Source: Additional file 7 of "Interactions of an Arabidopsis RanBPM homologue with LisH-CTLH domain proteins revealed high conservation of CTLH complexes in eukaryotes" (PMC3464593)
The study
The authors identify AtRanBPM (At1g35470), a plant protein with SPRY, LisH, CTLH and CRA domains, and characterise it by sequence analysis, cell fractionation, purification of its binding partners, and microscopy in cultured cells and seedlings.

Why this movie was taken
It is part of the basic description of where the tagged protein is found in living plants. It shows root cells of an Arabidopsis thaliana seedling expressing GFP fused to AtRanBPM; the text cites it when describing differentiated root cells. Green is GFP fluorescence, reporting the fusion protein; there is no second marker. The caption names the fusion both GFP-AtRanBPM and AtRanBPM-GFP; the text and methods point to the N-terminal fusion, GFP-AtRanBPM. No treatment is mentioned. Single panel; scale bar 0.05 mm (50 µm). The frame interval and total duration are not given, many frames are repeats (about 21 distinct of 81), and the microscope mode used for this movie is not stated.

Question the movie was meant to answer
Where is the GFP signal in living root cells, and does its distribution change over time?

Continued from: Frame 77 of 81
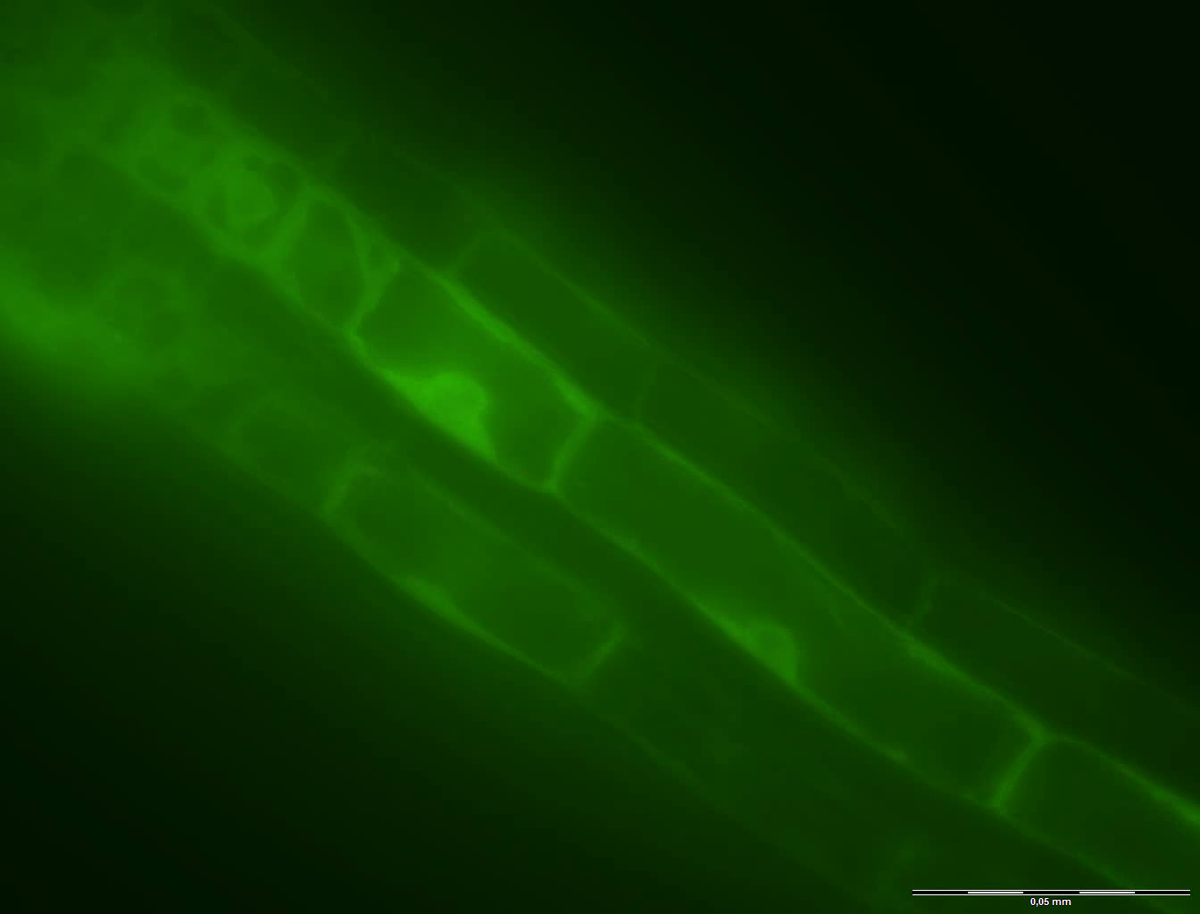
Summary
These Arabidopsis root cells appear to lie along a maturation gradient. Younger cells contain several vacuoles, while older ones have a large central vacuole and a thin layer of cytoplasm against the wall. GFP-AtRanBPM marks this cytoplasm and a thicker pocket, probably around the nucleus, and appears largely absent from vacuoles.

The walls stay fixed while the cytoplasm keeps rearranging. In the long cell, a wedge fills the far corner at frame 24, draws back by 29, flattens by 39, returns by 48 and shrinks to a short projection by 58. That projection becomes a thin strand at 68 and is gone by 72. In the short cell, the streak opposite the nuclear pocket compacts (15), spreads (29), gathers again (39, 58) and has split in two by 77. The next cell shows brief knots (10–15) and a streak that comes and goes along one wall (39–58). Both pockets change outline and stay at their walls, though the long cell's dim centre wanders by a few micrometres.

Reversible, differently timed shifts in separate cells fit streaming. In Arabidopsis root epidermis, rapid vacuole-membrane movements linked to streaming occur over seconds to minutes and depend on actin [PMC12583038]; actin and myosin are the probable drivers here, untested. Small focus changes contribute. The file holds about 17 distinct images at even spacing, but real speeds are unknown because the frame interval is not given.

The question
The signal lies in peripheral cytoplasm and the presumed nuclear pockets, and its distribution changes locally and repeatedly. Frames 24, 48, 58 and 77 show this best; frame 1 gives the starting layout. Nothing shows net movement into or out of the nucleus, and compact knots do not last.

The movie answers the question only partly. It clearly shows a mobile pool, but without a nuclear marker, and with out-of-focus haze, it cannot separate nuclear from perinuclear protein. The long cell's 3–4 µm dim centre suits a nucleolus in a labelled nucleus, whereas the short cell's rimmed pocket at 72–77 suits cytoplasm around a weaker nucleus. A smaller plasma-membrane pool also remains possible. Without free GFP for comparison, the pattern could simply mirror the cytoplasm rather than a specific property of AtRanBPM.

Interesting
1. The long cell's far corner fills and empties twice (frames 24–58). Corners may hold cytoplasm where streaming turns. I am moderately confident in the recurrence, less in the cause. Timed confocal stacks with an actin marker and latrunculin B would test it.

2. The two younger cells nearest the short cell change internally. In the nearer one, a diffuse corner patch at frame 53 narrows into a curved strand that cuts off a small compartment and lasts to the end. In the other, a ringed body with a dim centre, perhaps a nucleus suspended between vacuoles, is present from frame 1 while the dark spaces around it change shape. This could be vacuole remodelling, but refocusing is a strong alternative, so confidence is low. A tonoplast marker and a nuclear marker in timed stacks would decide.

3. The short cell is consistently brighter than its neighbours in the same file. This could reflect uneven transgene expression, protein turnover or more cytoplasm in focus. I am confident in the difference, not the cause. Ratio imaging against a free red fluorescent protein, with confocal sectioning, would separate these.

